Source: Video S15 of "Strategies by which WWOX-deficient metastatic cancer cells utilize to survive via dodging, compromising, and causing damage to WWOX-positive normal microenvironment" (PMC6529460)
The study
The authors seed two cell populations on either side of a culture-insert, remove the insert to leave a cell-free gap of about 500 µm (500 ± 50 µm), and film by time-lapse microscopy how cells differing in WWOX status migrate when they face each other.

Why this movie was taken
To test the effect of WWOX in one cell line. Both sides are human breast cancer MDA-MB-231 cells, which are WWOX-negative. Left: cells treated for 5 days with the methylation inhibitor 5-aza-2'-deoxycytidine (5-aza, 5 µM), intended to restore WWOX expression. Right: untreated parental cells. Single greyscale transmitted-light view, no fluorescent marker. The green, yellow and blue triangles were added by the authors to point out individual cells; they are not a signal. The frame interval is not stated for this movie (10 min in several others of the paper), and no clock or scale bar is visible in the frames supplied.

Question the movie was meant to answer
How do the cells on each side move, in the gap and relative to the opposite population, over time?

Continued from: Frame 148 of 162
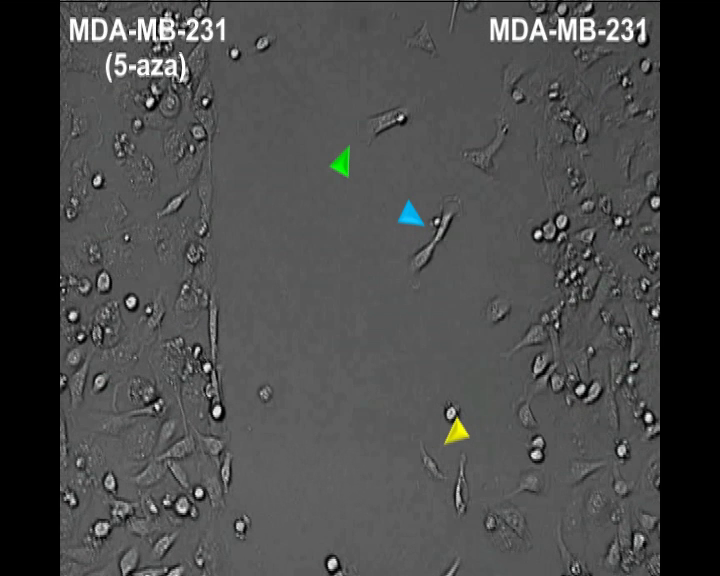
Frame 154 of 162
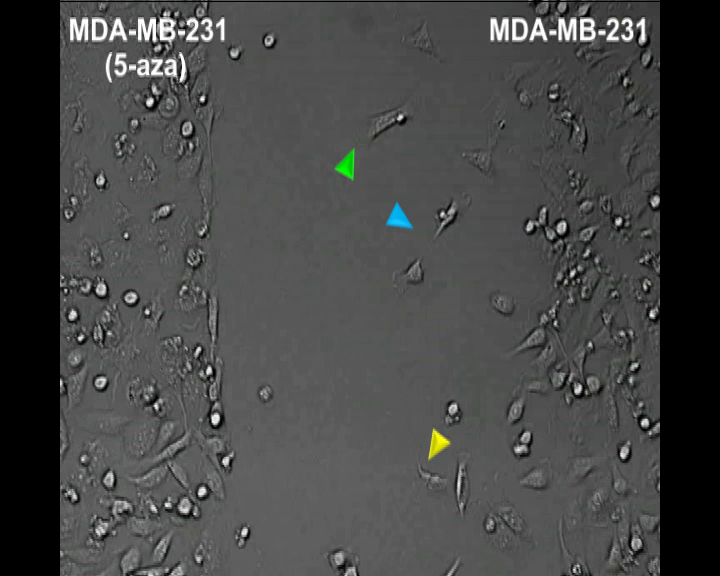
The touching lead cells complete their separation, strengthening contact inhibition of locomotion as the explanation. The "lower" cell keeps advancing toward the treated side behind a thin lamella, drawing their shared neck into a thread that holds, then gives way late. Both ends recoil: the lower cell becomes a compact fan with its lamella still forward, and its knob-bearing neighbour shortens with a tapered tail. Opposed traction at the outer fronts probably loaded the contact until weak adhesions failed. Both cells are parental, so this does not test repulsion by treated cells.

The upper cell barely travels, while the middle cell bends into a short crescent. On the parental side, a cell releases its long thread and becomes a free spindle. The central one of three clustered rounded cells splits into two smaller touching cells, a probable division that completes the rounding seen earlier. At the gap's lower edge, one of the paired rounded cells starts to respread. The rounded cell near the middle cell is blebbing again after a smoother spell; having done this on and off since early in the movie without breaking up, it need not be dying.

Treated cells still reshape, one spindle shortening, but their margin holds.

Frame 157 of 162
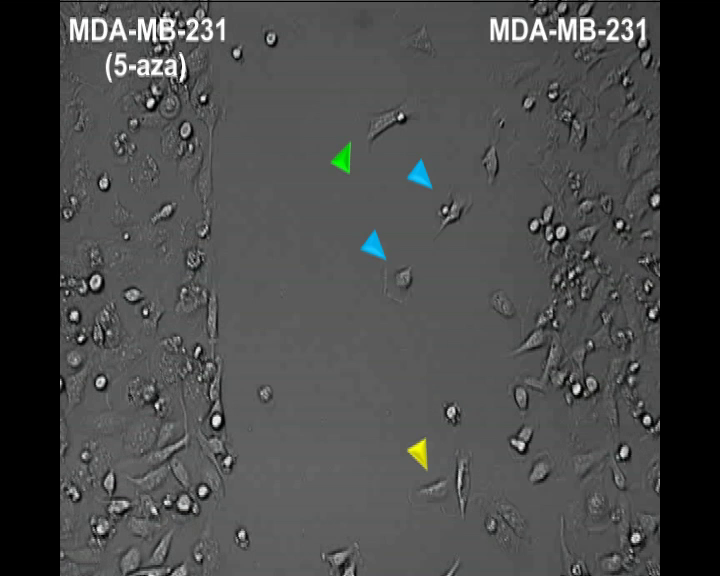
The separated lead cells now behave differently, so repolarisation after contact looks secure in only one of them. The "lower" cell contracts its fan-shaped body to a compact oval, which moves toward the treated side behind a broader, very thin lamella. This probably reflects Rac/Arp2/3-driven actin growth outpacing the body it must pull. Its knob-bearing neighbour stays almost in place, losing its rounded far lamella and putting out several short spikes, as if fronts were competing. Contact inhibition of locomotion can be one-sided, so it still fits, but mutual flight is not seen.

A fan-shaped parental cell nearby collapses its front facing the treated side and becomes a spindle slightly closer to its own population, without visible contact. Spontaneous switching would explain that. The middle cell opens its crescent and respreads a thin lamella. The rounded cell near it still blebs but stays whole, which gives no sign of death.

At the parental edge, a thread-like cell shortens and others round up. The treated margin holds.

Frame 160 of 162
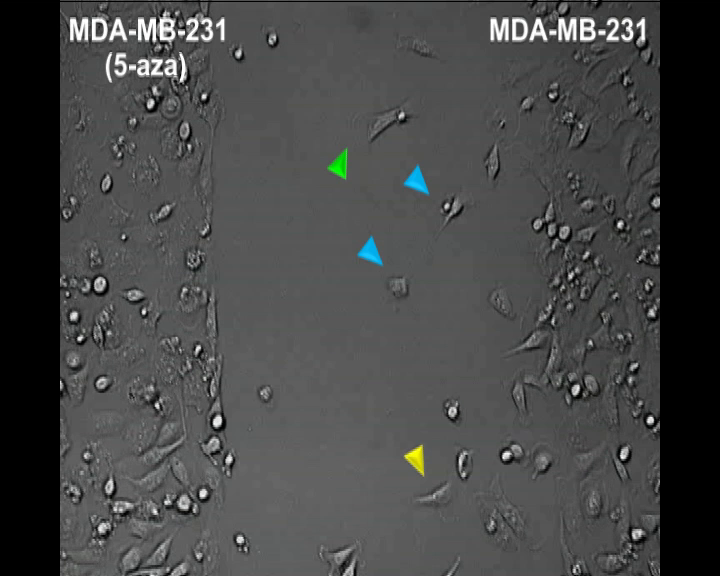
The knob-bearing lead cell has now resolved its competing fronts, so its turn away from the former contact looks more secure than in my last note. Its spikes are gone, leaving one tapered tail toward the "lower" cell and a small, faint spread at the opposite end. Its body has hardly moved, however, so this is repolarisation without escape yet. The lower cell's body shifts slightly further toward the treated side while its very thin lamella disappears from view. Probably that sheet was withdrawn as actomyosin tension pulled the body forward, though it may simply be too thin to see.

The middle cell loses its spread sheet and narrows to a spindle, while the long spindle beside it shortens to an oval, possibly rear release or early mitotic rounding. The upper cell barely travels.

At the parental edge, one cell lengthens its tip into the gap, an oval cell narrows, and others round up. Treated cells reshape, but their margin still holds.

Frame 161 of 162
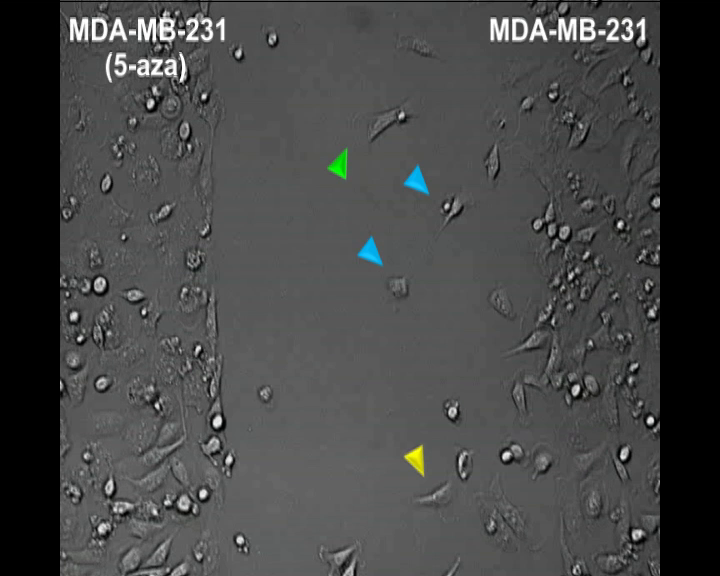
The cells do not change here because this frame repeats the previous picture: the movie shows each recorded picture for three frames. No time has passed, so nothing can be concluded about migration stopping. The "lower" cell's thin lamella is still out of view, and its knob-bearing neighbour has not yet moved away from their former contact, so whether that repolarisation leads to escape stays open.

The end state is still informative. Parental cells have crawled, mostly singly, and turned repeatedly without a marked cell reaching the treated population. The lower cell came to about a third of the gap width from the treated margin, fell back beyond the middle of the gap, and ends near its middle. Neither confluent edge has advanced much: the parental cells in the gap are largely those already there at the start, plus a few later entrants and probable daughters, and the treated margin has lost only one small blebbing cell into the gap. Weak invasion by the treated side fits restored WWOX, but also other 5-aza effects, including toxicity, and WWOX expression is not visible here.

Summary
MDA-MB-231 cells crawl mostly alone: they extend a lamella, anchor it, then pull in the rear, probably through Rac-driven actin growth and RhoA-driven contraction. From frame 1, parental cells already lay in the gap while treated cells kept a straight margin. By frame 19 two marked cells approached the treated side. By frame 34 their protrusions had retracted, and fronts regrew by frame 43. Two lead cells came close around frames 52–55 and had parted by frames 67–73. The lower cell came nearest the treated margin, about a third of the gap width away, near frame 85. It then fell back about 200 µm by frame 142, if the gap is 500 µm. It met a knob-bearing neighbour near frame 133; they repolarised by frame 148 and separated by frame 154, sending it toward the treated side again. Probable divisions occurred on both sides (for example frames 91–94 treated, 151–154 parental). Each recorded picture is held for three frames, so there are 54 time points. At the 10 min interval of the paper's other movies this would be about 9 h, and the retreat about 1 µm/min, near the 0.8 µm/min reported for freely crawling cells of this line (PMC8491951).

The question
The movie answers this partly. Parental cells crawl mostly singly and turn repeatedly, and none of the marked cells crosses the gap. The lower cell's retreat (frames 85–142) fits the authors' description of retrograde migration, but it later turned back. The middle cell's net travel is mostly along the gap, and the upper cell ends a little nearer the parental side than it began. Single cells of this line keep a heading for only about an hour on average, with wide spread (PMC8491951), so spontaneous turning fits as well as a diffusible cue. No marked cell touched a treated cell, so repulsion by treated cells is untested.

Treated cells move and reshape behind a nearly stationary margin, which sheds only one small blebbing cell. The parental edge also hardly advances, and most of the asymmetry was present in frame 1. In the paper's movie of untreated MDA-MB-231 facing L929, single cells entered about a fifth of the gap over the same number of pictures, so the treated side looks less invasive, but the partner differs. The starting asymmetry, 5-aza's broad effects and the lack of a WWOX readout or an untreated-versus-untreated comparison here prevent attributing the difference to WWOX.

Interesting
1. Long treated cells lie along their margin rather than pointing into the gap (frames 97, 139, 161). The insert's footprint may guide them, independently of WWOX: the paper's U0126-treated MDA-MB-231 cells also start lined along a straight margin, yet later advance. The alignment is clear, the cause a guess. Swapping sides, imaging the substrate and using a barrier without coating damage would test it.

2. The upper cell and the lower cell's later partner carry bright knobs from first frame to last while still crawling. Attached debris or a captured dying cell could explain this; persistence argues against transient blebs. A separate rounded cell in the gap blebs on and off throughout without breaking up, so blebbing here need not mean death; MDA-MB-231 can bleb without dying (PMC9016622). Annexin V, membrane and pHrodo labels would help.

3. Lead-cell contact is followed by delayed, uneven repolarisation (frames 139–160). Contact inhibition of locomotion is likely, but similar turns occur without contact. The authors' final markers give both cells the same label, yet the partner can be followed back to frame 1, so it is not a daughter born in the movie. Rac/RhoA sensors during many collisions would test the mechanism.

